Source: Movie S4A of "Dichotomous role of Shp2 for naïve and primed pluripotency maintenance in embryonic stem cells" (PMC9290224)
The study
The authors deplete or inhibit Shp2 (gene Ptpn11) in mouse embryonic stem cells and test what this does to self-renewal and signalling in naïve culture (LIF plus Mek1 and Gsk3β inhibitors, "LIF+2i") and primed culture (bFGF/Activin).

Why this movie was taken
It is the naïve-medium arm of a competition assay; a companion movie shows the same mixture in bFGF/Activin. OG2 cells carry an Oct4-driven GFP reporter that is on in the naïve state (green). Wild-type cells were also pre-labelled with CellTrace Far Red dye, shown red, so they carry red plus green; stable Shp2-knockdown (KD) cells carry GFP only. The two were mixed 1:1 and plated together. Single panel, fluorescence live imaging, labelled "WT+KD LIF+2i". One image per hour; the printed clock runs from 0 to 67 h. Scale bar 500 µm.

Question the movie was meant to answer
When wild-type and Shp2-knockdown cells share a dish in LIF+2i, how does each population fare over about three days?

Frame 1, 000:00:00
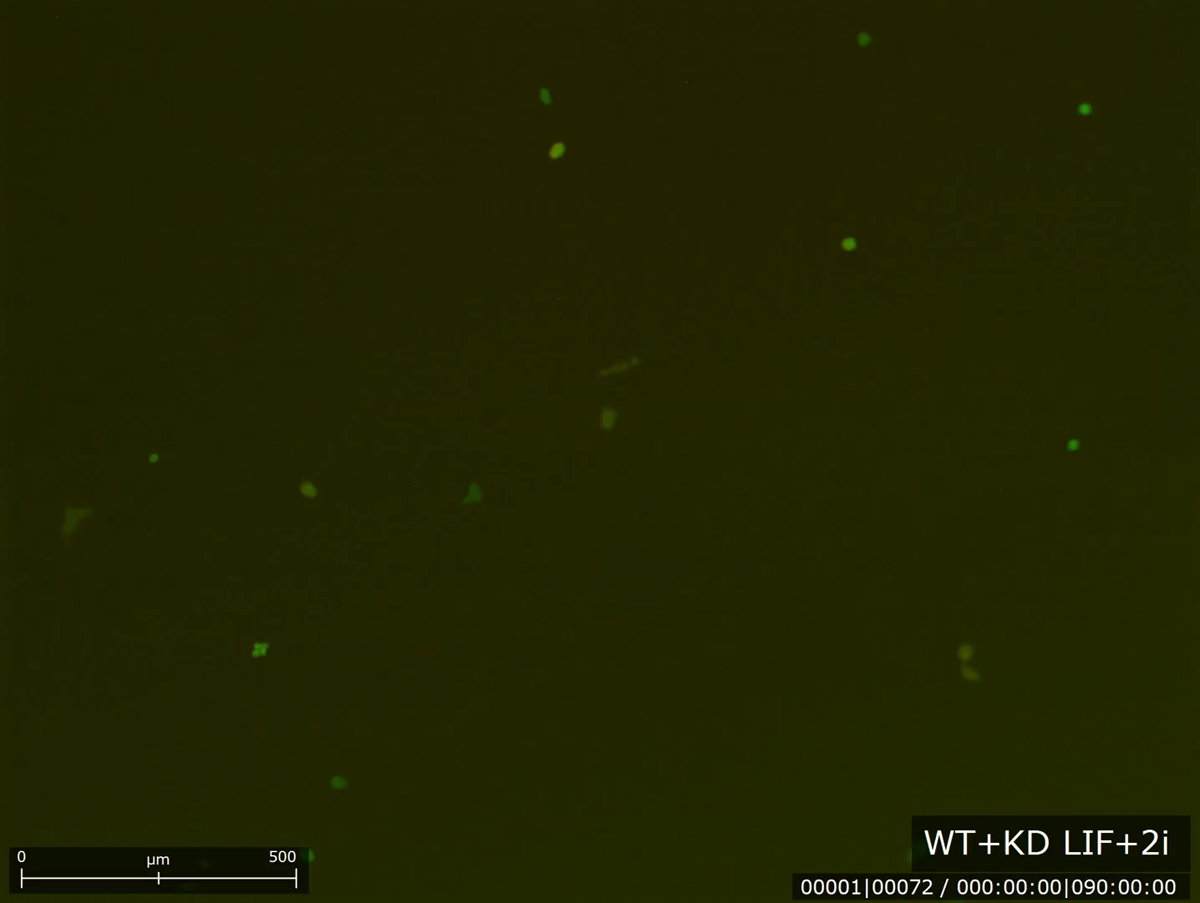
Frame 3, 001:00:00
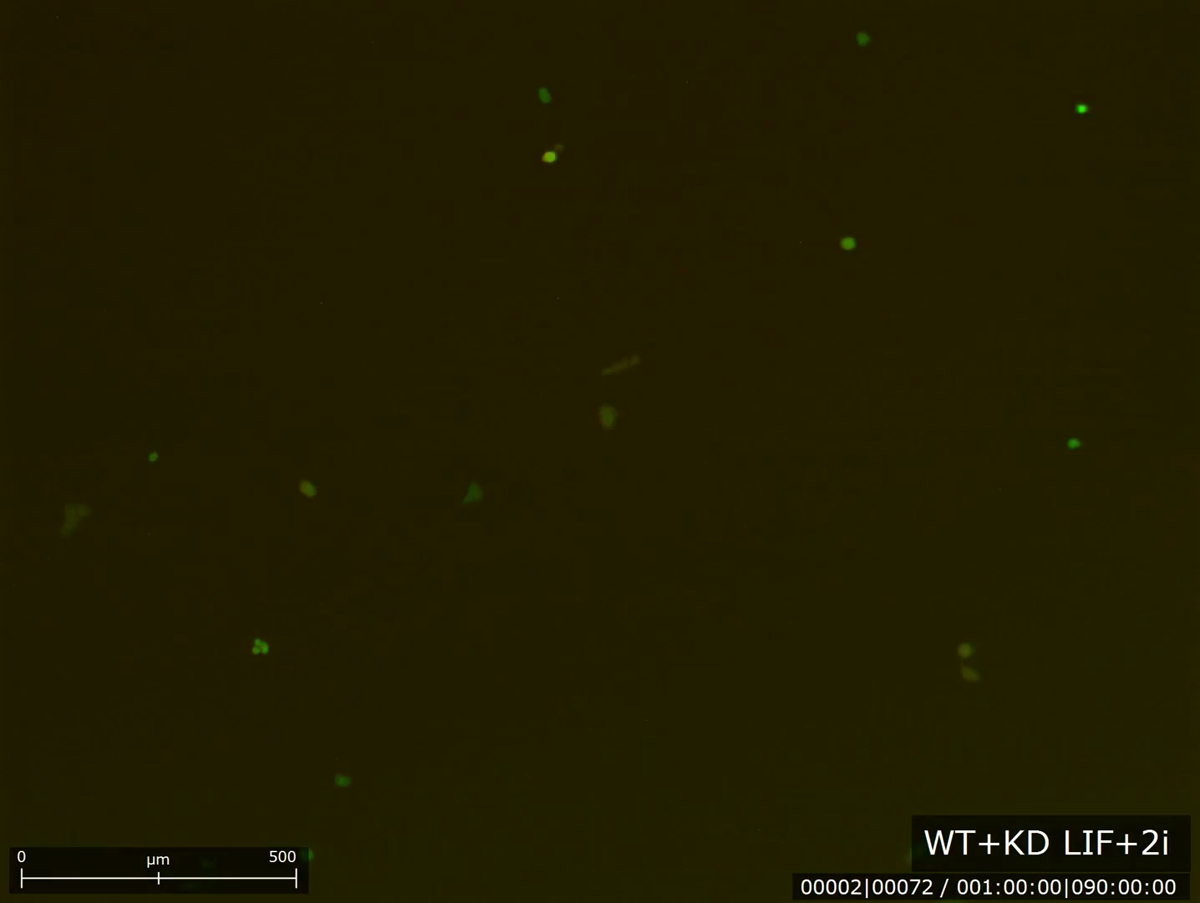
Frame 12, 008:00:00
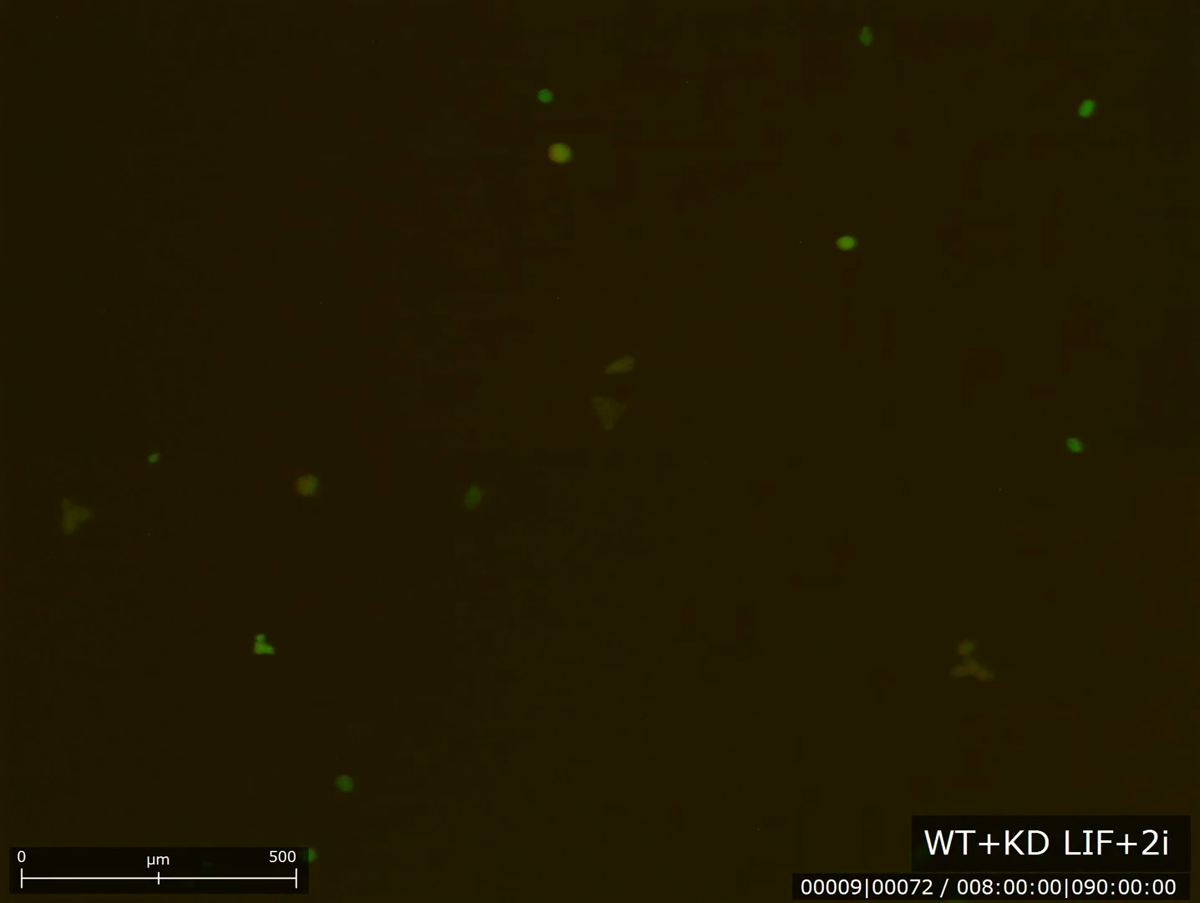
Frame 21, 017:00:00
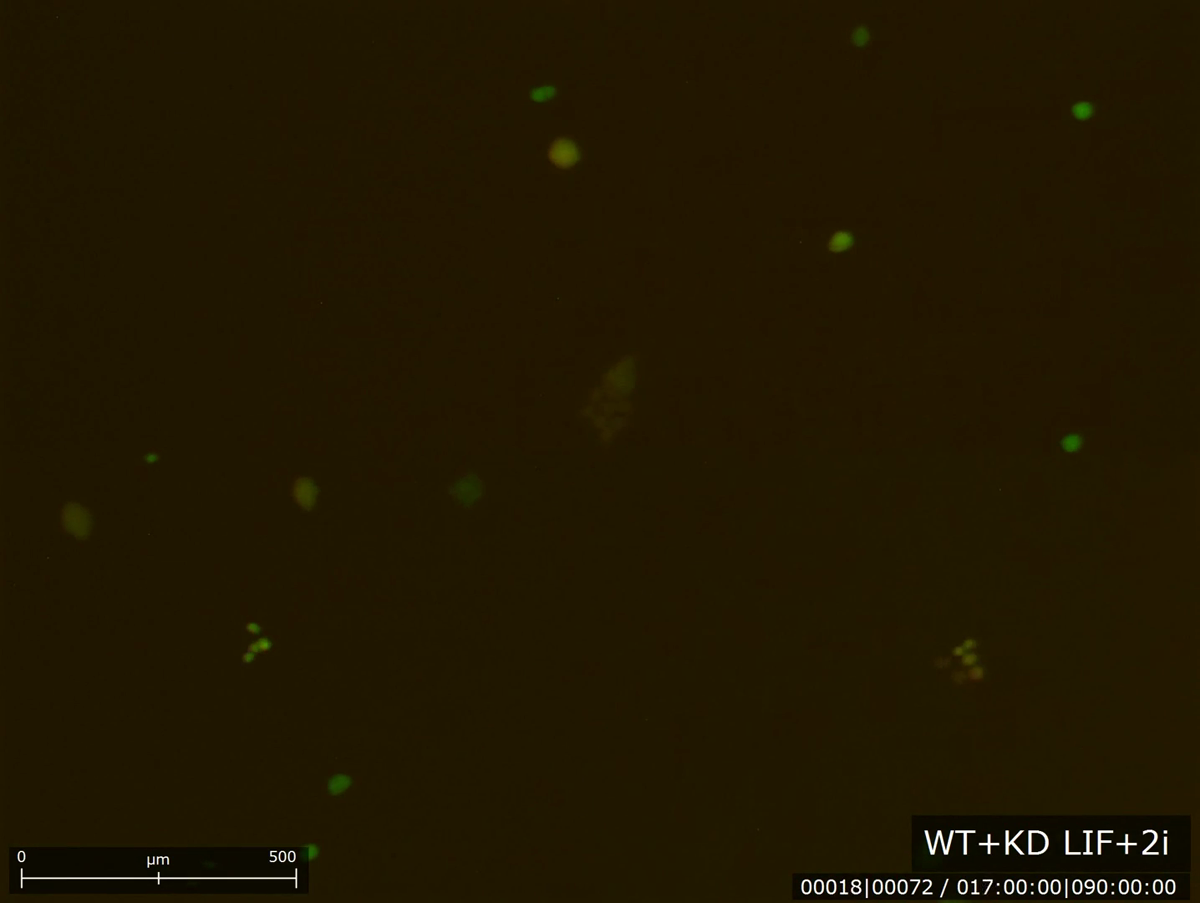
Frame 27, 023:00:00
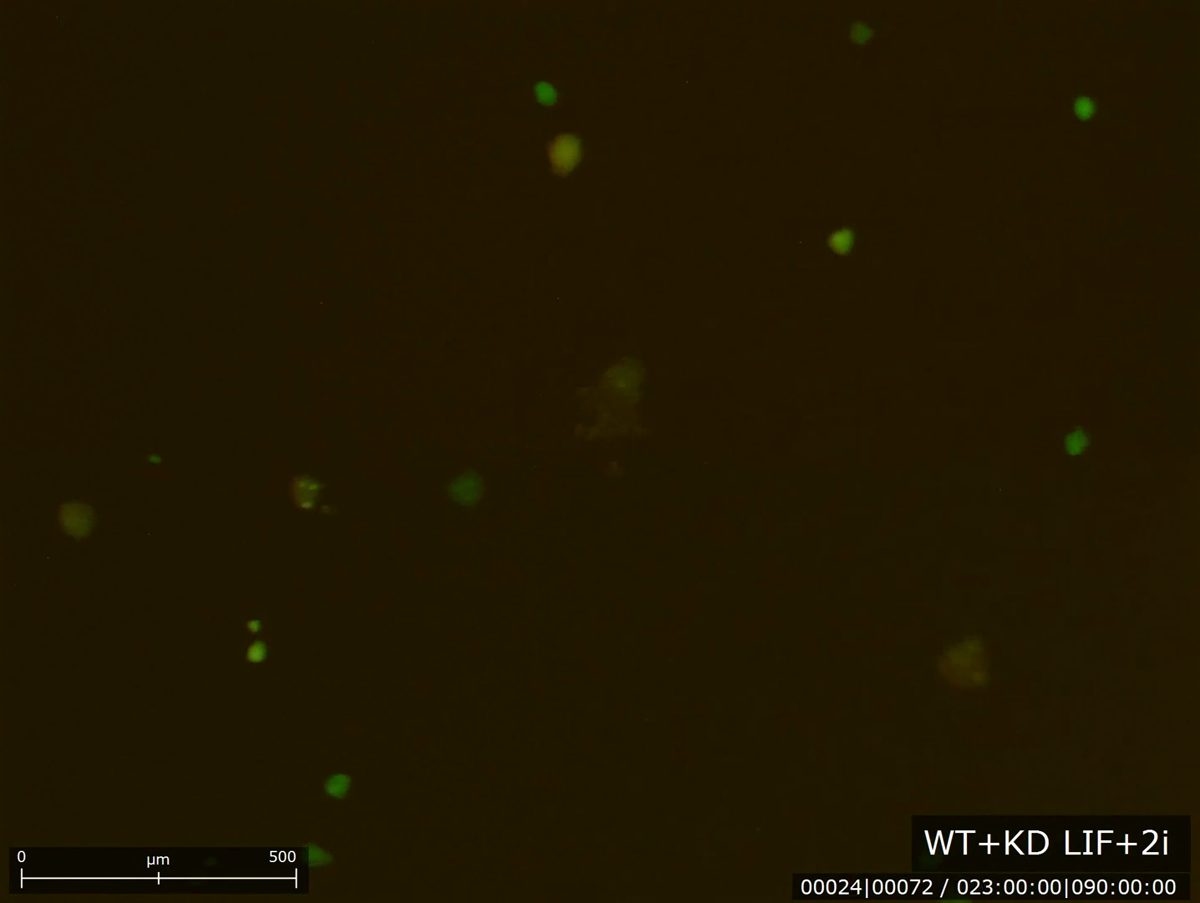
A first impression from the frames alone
Shape differs between the populations although growth does not: knockdown colonies dome, wild-type colonies spread, with Mek1 inhibited. Frames: by 43-67 h most GFP-only colonies are small, smooth and bright, while most double-labelled ones are broad, dim and pointed, although total GFP gains are similar. Most dim, spread cells were already double-labelled at 0 h. Known: Shp2 also acts on focal adhesions, Src/FAK and Rho signalling, which Mek1 inhibition does not bypass. Inference: the medium may rescue Shp2's role in proliferation and leave its role in adhesion exposed. Because the difference is present from the start, dye loading, cell-line differences or plating history could also cause it.

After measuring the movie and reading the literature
Shp2-depleted stem-cell colonies stay round and compact
In one field, five of five measurable mouse stem cell colonies with little Shp2 were round and compact at 43 hours while four to five of seven normal colonies had spread, a shape difference the source paper already reports and whose cause no movie here tests.

What is untested comes first. Nothing in the movies or figures separates loss of Shp2 from clonal history, or adhesion from naive-state signalling: there is no rescue, scrambled-shRNA line, label swap or adhesion marker. 

What is seen is real but modest. When wild-type and Shp2-knockdown cells share a dish in LIF+2i, 5 of 5 interior knockdown colonies are round at 43 h, while 5 of 7 wild-type colonies are not (4 of 7 if the threshold is scaled to each colony's brightness). Median circularity is 0.96 against 0.81 and brightness per pixel is more than double, yet integrated GFP per colony is equal. The area difference, about twofold, is not significant. Two or three wild-type colonies are as round as knockdown ones, and one cropped knockdown colony at the edge is dim and ragged. At 1 h shape and brightness do not differ, so the claim that the difference is there from the start is not supported.

The first reader worried about the dye. Undyed monocultures answer that in two of two pairs: 5 of 5 wild-type colonies in S2A are irregular against 1 of 5 borderline knockdown colonies in S2B, and in brightfield the knockdown colonies cover a third of the area mid-movie (p=0.0003), although brightfield circularity separates at only one of five frames. The shape follows the cell line. In bFGF/Activin the same contrast appears by 44 h, so it is not peculiar to Mek1 inhibition; poor knockdown growth there confounds it.

The paper already says that knockdown cells show a clear 'colonial dome shape' with more GFP, and shows it in Figs 2B, 2D and 3A and in Fig. 3C, the figure made for this movie. Independent Shp2-null clones were described earlier as densely packed with smooth outline (PMC2655646).

For cause, the paper's account, a reinforced naive state with more Stat3 phosphorylation, fits best; spreading is known to accompany loss of self-renewal (PMC3898852). The adhesion reading is possible but leans the wrong way on the little evidence there is: acute Shp2 inhibitor in LIF+2i looks like the mock, and knockdown colonies lose the dome without the Gsk3b inhibitor. A clone effect remains open because the line was picked from one colony.

Verdict: confirmed, repeated, line-linked, already reported; mechanism inferred only. Caution: summed red grows with the colonies, unlike a diluting dye, so red should be read only as an identity label.

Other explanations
1) Mek-independent adhesion role of Shp2 (Src/FAK/Rho), the first reader's reading. Untested; about 0.15-0.2. For: the contrast persists with iMek1; SHP2 N-SH2 associates with focal adhesions (PMC4683442, abstract only). Against: acute iShp2 in LIF+2i looks like mock at 2 days, and mock WT there is already domed (Fig. 5G, a check, small panels); KD loses its dome when iGsk3b is removed (Fig. 2I); the contrast also appears in bFGF/Activin without iMek1, so the movie does not isolate a Mek-independent part.
2) Clone or selection effect: KD is a single-colony pick from a G418-selected pool and no scrambled line is described. Not excluded; about 0.2 as main cause, lowered by the independent Shp2-/- clones.
3) Dye toxicity or dye-induced spreading: not needed; undyed WT also spreads (2 of 2 pairs). A formal label swap was not done.
4) Focus, brightness or threshold artefact: unlikely; shape separates with fixed and self-scaled thresholds, in one field, though the self-scaled count drops to 4 of 7 WT.
5) Fewer cells in KD: unlikely; equal integrated GFP, and Fig. 3A cell counts are not lower in KD.

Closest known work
Nearest is the source paper PMC9290224 (opened): same cells, medium and dome phenotype; it lacks a shape measurement and an adhesion test. Nearest independent paper is PMC2655646 (opened): all Shp2-/- mESC clones densely packed with smooth outline; differs in being knockout in standard mESC medium, not knockdown in LIF+2i. PMC3898852 (opened): mESC spreading accompanies loss of self-renewal; nothing on Shp2 in the passages read. PMC6015663 (opened): review, SHP2 in ESC self-renewal and in focal adhesions of neural stem cells. PMC4683442 (not opened, abstract only). What is left as new: only the per-colony numbers and the untested adhesion idea.

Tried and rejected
Dye as cause (2 of 2 undyed pairs show the contrast). Threshold artefact (fixed 6-18 and self-scaled; WT non-round count falls from 5 to 4 of 7 with self-scaling). Growth difference (integrated GFP equal). Difference at plating: not supported for shape at 1 h. Brightfield circularity: p=0.22, 0.10, 0.03, 0.68, 0.38 over five frames, so only 1 of 5 supports it; the texture mask is coarse and WT colonies merge (the last frame's WT area is inflated by merging). Brightfield area also does not differ at the first two frames (p=0.09, 0.21). S4B shape: no difference at 0 h (p=0.79) or clearly at 21 h (p=0.09), only at 44 h. GFP level was not compared between movies (different scaling).

